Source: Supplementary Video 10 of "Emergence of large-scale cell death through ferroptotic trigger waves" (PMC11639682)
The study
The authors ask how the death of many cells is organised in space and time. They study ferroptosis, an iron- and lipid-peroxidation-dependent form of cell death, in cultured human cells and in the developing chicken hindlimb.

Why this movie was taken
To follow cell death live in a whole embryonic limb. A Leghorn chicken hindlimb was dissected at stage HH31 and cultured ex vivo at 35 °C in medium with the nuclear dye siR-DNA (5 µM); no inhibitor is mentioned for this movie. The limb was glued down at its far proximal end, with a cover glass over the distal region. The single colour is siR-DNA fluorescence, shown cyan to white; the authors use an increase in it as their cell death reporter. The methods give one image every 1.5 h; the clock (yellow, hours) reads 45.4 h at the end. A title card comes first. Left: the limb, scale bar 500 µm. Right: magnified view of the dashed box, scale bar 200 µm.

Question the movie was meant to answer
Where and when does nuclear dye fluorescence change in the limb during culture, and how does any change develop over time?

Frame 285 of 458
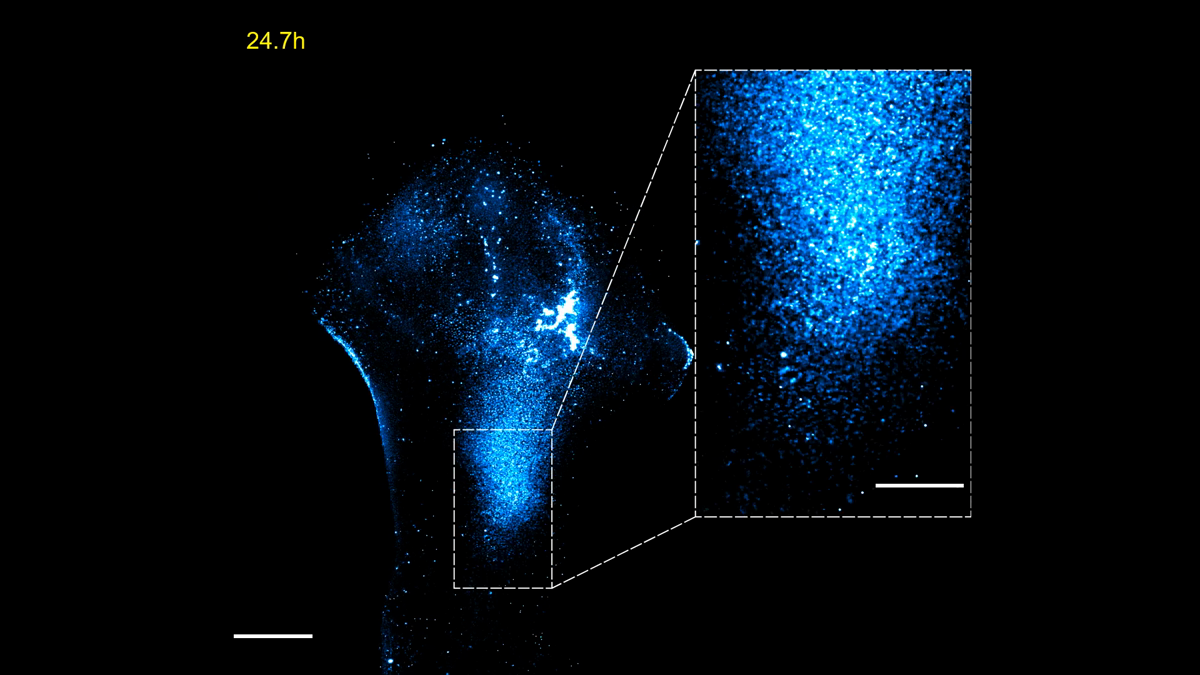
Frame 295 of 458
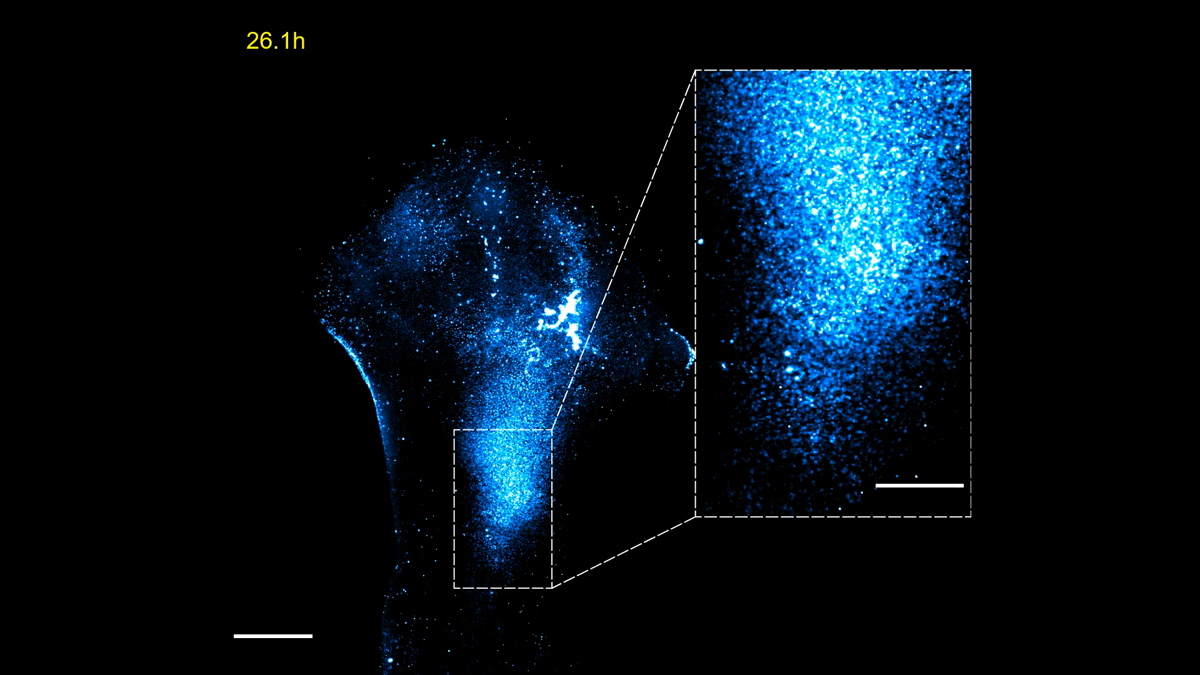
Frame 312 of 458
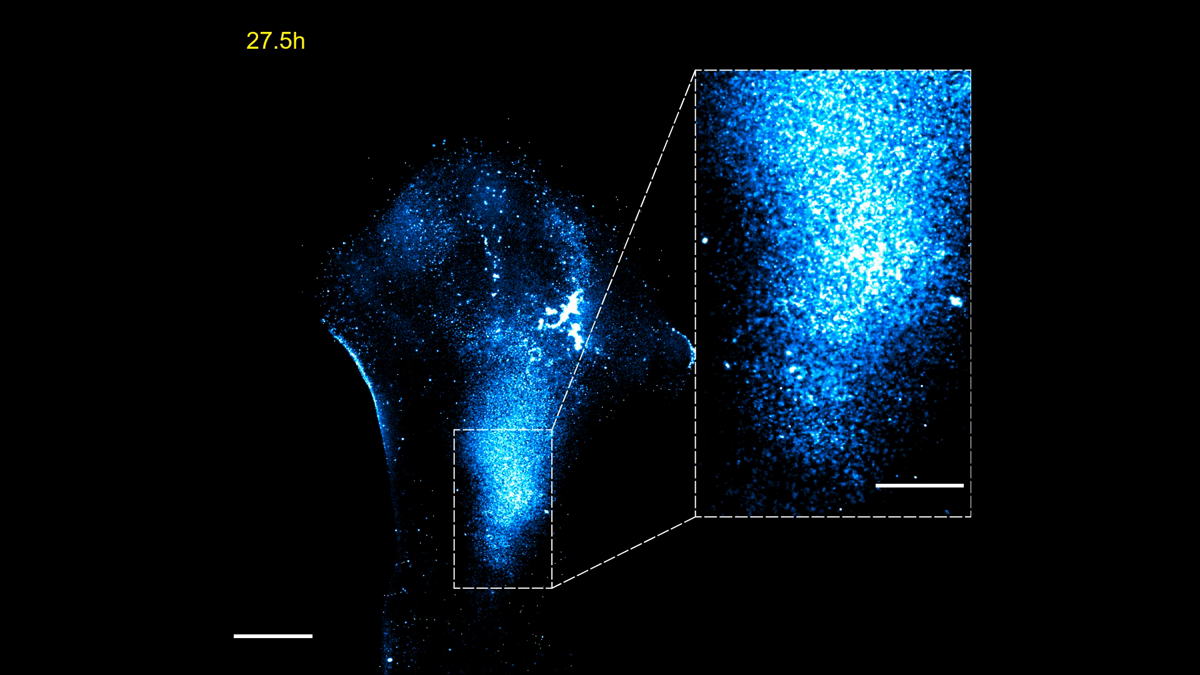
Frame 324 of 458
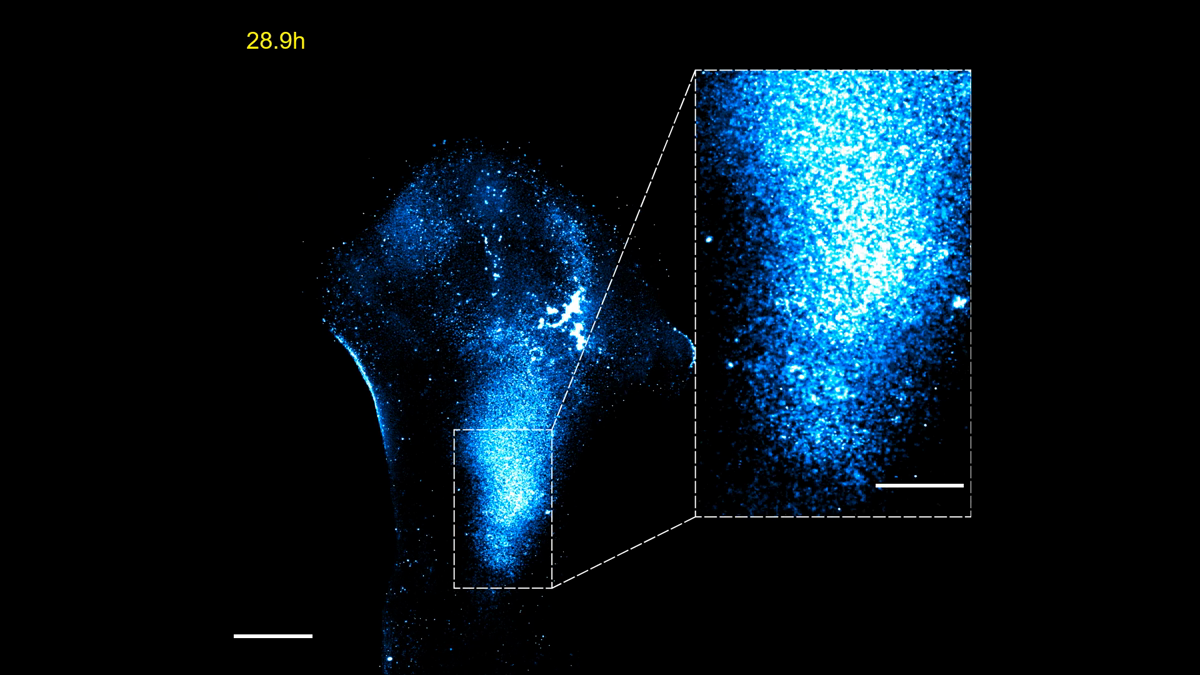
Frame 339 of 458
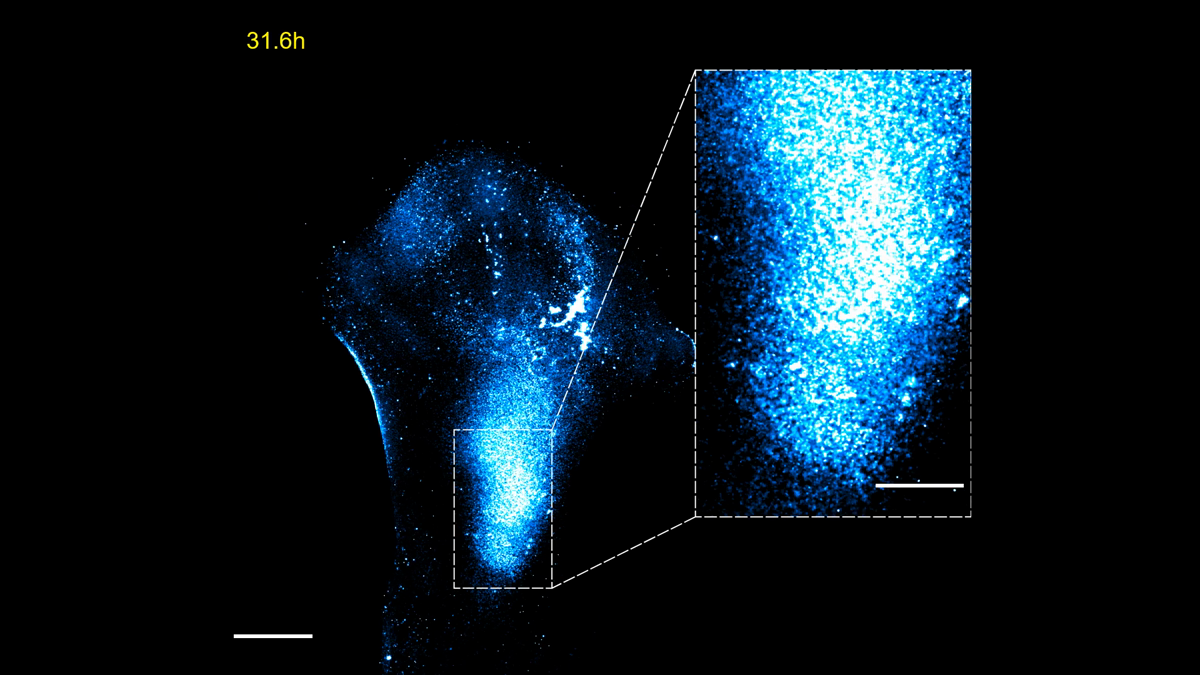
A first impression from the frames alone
Advance of more than 1 µm per minute changes to a lasting, rounded arrest, with faintly labelled cells beyond it that do not progress. Seen: the edge advances at about 1-1.5 µm per minute until about 26 h, slows by 28-31 h, then gains only tens of micrometres up to 45.4 h. Earlier faint fringes crowded and brightened within hours, whereas this one stays faint. Inference: the front meets a tissue boundary, stronger GPX4 or glutathione defence, or better supplied cells. The arrested fringe may be cells held just below the death threshold, which would be an unusually accessible state. The background does not explain an arrest.

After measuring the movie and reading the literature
Limb death wave nearly stops partway up
In two of two filmed chick legs kept in culture, a spreading zone of dying cells runs up the shank at over one micrometre per minute and then slows to a crawl; in one of the two it ends as a nearly still, rounded edge, and why it stops there has not been tested.

No experiment here tests why the front stops: nothing was stained, sectioned in depth or perturbed at that place. What follows separates what is seen from what is guessed.

In a cultured chick leg, a zone of bright nuclei, the authors' sign of ferroptotic death, moves from the foot up the shank. In Video 10 it advances at about 1.3 µm per minute from 20 to 27 h, close to the paper's 1.15. It breaks speed at 27-29.5 h and then gains about 150 µm in 18 h. Five display thresholds agree and drift is small. In Video 11, the only other limb, the front also slows strongly, but still creeps at 0.08-0.16 µm per minute at the end. So slowing is 2 of 2 limbs and near-standstill 1 of 2.

The faint fringe is weaker as a finding. In Video 10 its inner part triples from 26 to 45 h and only its outer part levels off. In Video 11 the comparable fringe brightens from 0.5 to 46, and a faint lobe stands for about 12 h before advancing. Thus a lasting fringe is 1 of 2, and faint does not mean held. I had read the fringe as lighting with the front but staying weak; a strip-by-strip check supports that in only 2 of 4 strips of Video 10 and mostly contradicts it in Video 11, so I withdraw it.

Dim bands about 745 µm apart, probably tile joins, lie at the stop in Video 10 and near the speed break in Video 11. They cost about 10% in bright tissue and cannot hide the core, but they distort the fringe and part of the deceleration.

My best explanation, at about 45%, is tissue less prone to ferroptosis at the proximal end of the muscle death zone. For it: a rounded end, similar positions in two limbs, an HH33 section where lipid peroxidation ends at the shank muscle, and slowing that differs by level rather than occurring at one moment. Against it: proximally dense TUNEL reaching the image edge in HH32 limbs, continued creep in Video 11, and the fact that a fixed threshold on a brightening patch also slows. Depth, a pre-set zone and culture ageing remain open. GPX4, glutathione, supply and 'cells just below threshold' are untested.

The paper reports confinement and compares centre with sides; its figure ends at 27.5 h. A later review calls the termination of these waves largely unknown. What is left as new is when, where and how completely the front slows in two limbs: a new case of a known kind. Depth stacks and the lipid assay along the axis across the stop would decide it.

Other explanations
1. Depth or optics (about 20%): the responding layer leaves the imaged plane as the shank curves. For: smooth tail; no z-stack is described in the Methods passage read. Against: surface dots and lateral nuclei are visible beyond the stop, but perhaps in another layer. Untested.
2. Pre-set zone that brightens, plus fixed threshold (about 15%): no true wave reaches a wall; a patch of fixed outline lights up. For: mixed arrival order in Video 10 and smooth profile. Against: steady outward delay over rows 480-550 in Video 10 and in 3 of 4 strips of Video 11.
3. Culture ageing (about 10%): all edges slow within 21-32 h. Against: break times differ by level, and other areas brighten late.
4. Tile join alone (about 5%): a band lies near row 603, at the stop. Against: about 10% loss in the bright core at the 487 band; Video 11 passes its band by about 50 px; no bright axial tissue reappears beyond in Video 10. It did count against my reading: Video 11 breaks speed close to its band (rows 588-594 at thresholds 30-60), and the fringe is distorted.
5. Other, including slow dye loading for the fringe (about 5%).
GPX4, glutathione or supply are untested subtypes of the main explanation.

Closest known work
Nearest, opened: PMC11639682, the source: same limb and movie, reports regional confinement and a central-versus-lateral PUFA difference; does not time or place the proximal slowing. PMC13503882 (opened, passages): review; what 'ultimately terminates' limb spread 'remain[s] largely unknown'; tissue architecture as a limit; no new limb data. PMC13578633 (opened, passages): review, 'regional redox states limiting propagation'. PMC11947162 (not opened, abstract only): contact-dependent spread in cultured cells. Rodriguez-Guzman 2007 (death zone): not found, known only through the source. Left as new: the timing, position and incompleteness of the proximal slowing in two limbs.

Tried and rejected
Withdrawn: my earlier claim that the fringe lights with the front and fades by loss of amplitude; only 2 of 4 strips in one limb agree and the other limb mostly disagrees. Drift: rejected. Saturation: rejected, thresholds 8-60 agree. Tile join alone: rejected for the core, kept as a contaminant. Global loss of reporting: rejected. Noise: rejected, though the blank control box there was uninformative (r = 1.0). First seam test was dominated by drawn overlays; redone in overlay-free columns.

